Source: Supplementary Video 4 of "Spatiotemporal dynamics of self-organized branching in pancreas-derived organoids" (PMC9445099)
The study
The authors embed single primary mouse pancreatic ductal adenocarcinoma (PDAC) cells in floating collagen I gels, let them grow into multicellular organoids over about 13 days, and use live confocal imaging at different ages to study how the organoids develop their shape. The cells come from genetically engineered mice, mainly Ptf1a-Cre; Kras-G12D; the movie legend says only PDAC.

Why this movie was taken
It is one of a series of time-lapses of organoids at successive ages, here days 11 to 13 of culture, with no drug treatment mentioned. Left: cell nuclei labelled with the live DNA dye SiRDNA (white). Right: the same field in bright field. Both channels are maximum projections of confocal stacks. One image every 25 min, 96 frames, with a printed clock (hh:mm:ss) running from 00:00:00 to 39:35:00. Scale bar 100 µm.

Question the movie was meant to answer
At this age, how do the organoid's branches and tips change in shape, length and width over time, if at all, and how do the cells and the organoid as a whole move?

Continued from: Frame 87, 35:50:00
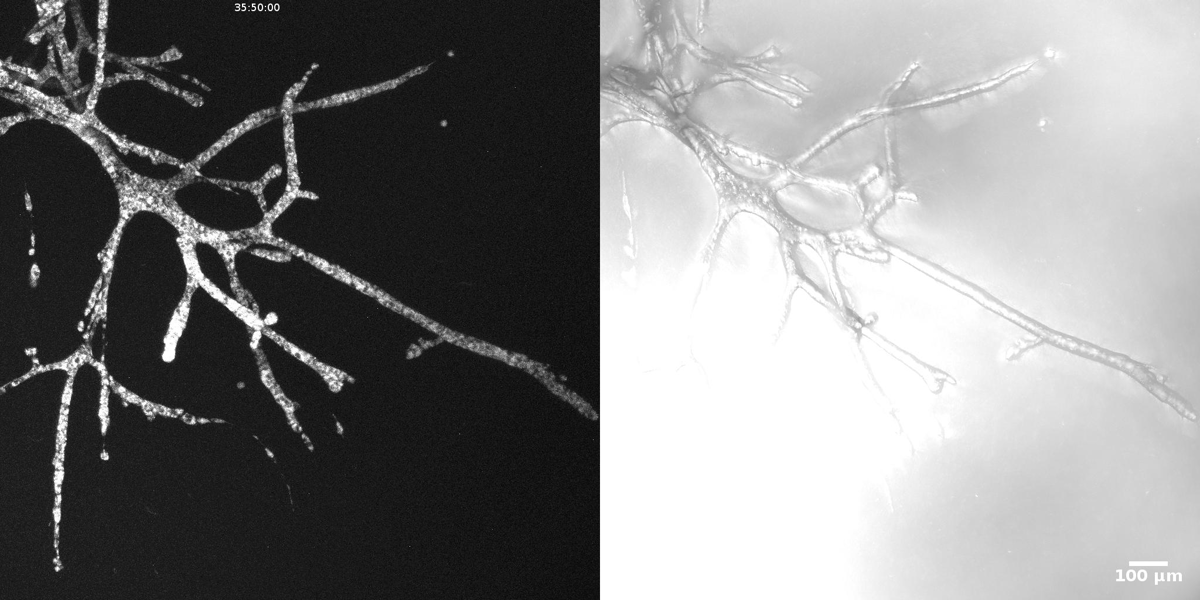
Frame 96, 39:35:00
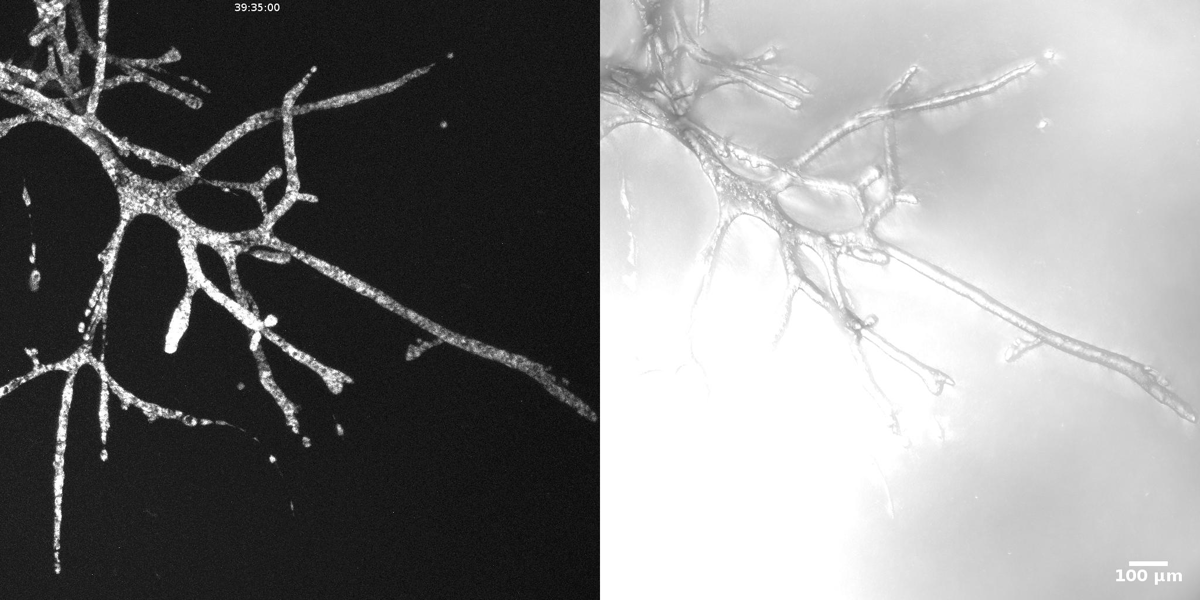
The organoid ends this period with thickening, retraction and local invasion side by side. The brightest central branch withdrew fastest now: its tip drew back by roughly 25 µm while the end broadened into a fuller club. Shortening and widening together suggest that cells were pulled or packed back into the cord, though division could add bulk; the movie cannot separate these. The tapered lower central branch also withdrew by about 15–20 µm, leaving a nucleus spaced ahead of its cord, as if that cell kept its hold on the collagen while the rest retracted.

On the curved lower side branch, the leaders slowed to about 10 µm and the cord gained some 20 µm. Nuclei now form a sparse trail without a thick cord, so consolidation there is incomplete. One nucleus in this trail became compact and bright, perhaps entering mitosis or dying. The uppermost right-hand cord and its rounded leader both stood nearly still.

The trunks, junctions and slender loop strand persisted. Over nearly 40 hours, cells repeatedly reshaped branch ends while the established framework kept its layout. The brightest central branch thickened most, several thin cords also widened modestly, and the longest branch's thin leading strand became a full, blunt cord. No lumen is evident.

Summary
The organoid is a cohesive tree of PDAC cords that is passing from invasion to thickening, branch by branch, on a persistent framework. Over the first 75 minutes the tissue mainly drifted with the gel. By 06:15 individual ends were behaving independently: nuclei filled the narrow strand leading the longest branch, a branch from the core invaded about 55 µm, and one prong of the right-hand fork began a retraction that absorbed it into its stem by 21:15.

The brightest central branch lost its pointed tip by 11:15, became bulbous by 16:15, then withdrew at a rising rate from about 24 h as it widened into a club. The tapered lower central branch also withdrew after about 29 h. In contrast, leaders moved far ahead of the uppermost right-hand cord and the curved lower side branch, with little cord behind them. A separate strand compacted by 16:15, then spread both ways. Trunks and main junctions kept their layout, and no lumen was evident. In this organoid system, losing spiky tips, retracting, rounding and widening define the thickening phase (PMC11269295).

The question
Length: net elongation was limited to a few ends. From about 24 h to 39:35 the brightest central branch shortened by about 50 µm, and the lower central branch by about 75 µm from its greatest length; the lowest branch gained about 35 µm. The uppermost right-hand leader advanced about 185 µm by 30:50, then stopped, and its cord followed more slowly. The longest branch gained little length.

Width: the middle of the brightest central branch grew from about 30 to nearly 50 µm, as a bright-field slice of the same branch also shows (Supplementary Video 11). The SiRDNA-labelled width of several thin cords rose from about 20 to 25–28 µm, while the already thick middle of the longest branch stayed near 32 µm. Its thin leading strand became a full, blunt cord. Thickening was thus real but uneven.

Movement: the organoid drifted by tens of micrometres with its gel, without clear migration as a whole. Most crowded nuclei cannot be followed singly, but their arrangement within four cords persisted longer later in the movie, even after matching early brightness and noise, so internal mixing probably slowed. In the lowest branch, cells bunched, opened a gap and closed it between about 05:50 and 07:55. An isolated labelled cell beside the uppermost right-hand tip changed shape and moved about 70 µm outward, so it is not debris. Projection, saturated bright field and rising SiRDNA signal limit width and cell-number measurements. SiR-DNA can itself cause DNA damage and G2 arrest (PMC5962532), so slowing need not be purely developmental.

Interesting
The brightest central branch shortened as it widened while neighbouring leaders invaded. This may be a local switch from pulling outward to retracting and packing cells, an early step toward a terminal bud. I am confident of the shape change, not its cause. Tracking mosaic-labelled nuclei with a cell-cycle reporter would separate cell return from division; inhibiting myosin would test contraction.

Leaders separated from their cords at several ends. On the uppermost right-hand branch a thin process first spanned the gap, but by 35:50 the leader was a rounded body with no clear connection. Raising contractility in such organoids can rupture branches between attached tip cells and retracting followers (PMC11269295); whether that happened here is a guess. A membrane marker with E-cadherin would show contacts, and laser-cutting the gap would test tension.

The separate strand moved one way for 16 hours, then its former rear travelled about 140 µm back along its path while its front crept about 55 µm forward. This is re-spreading, not inchworm advance, perhaps because the front met resistance or the emptied track was easier to enter. Imaging fibres and the leading edges at shorter intervals would tell these apart.

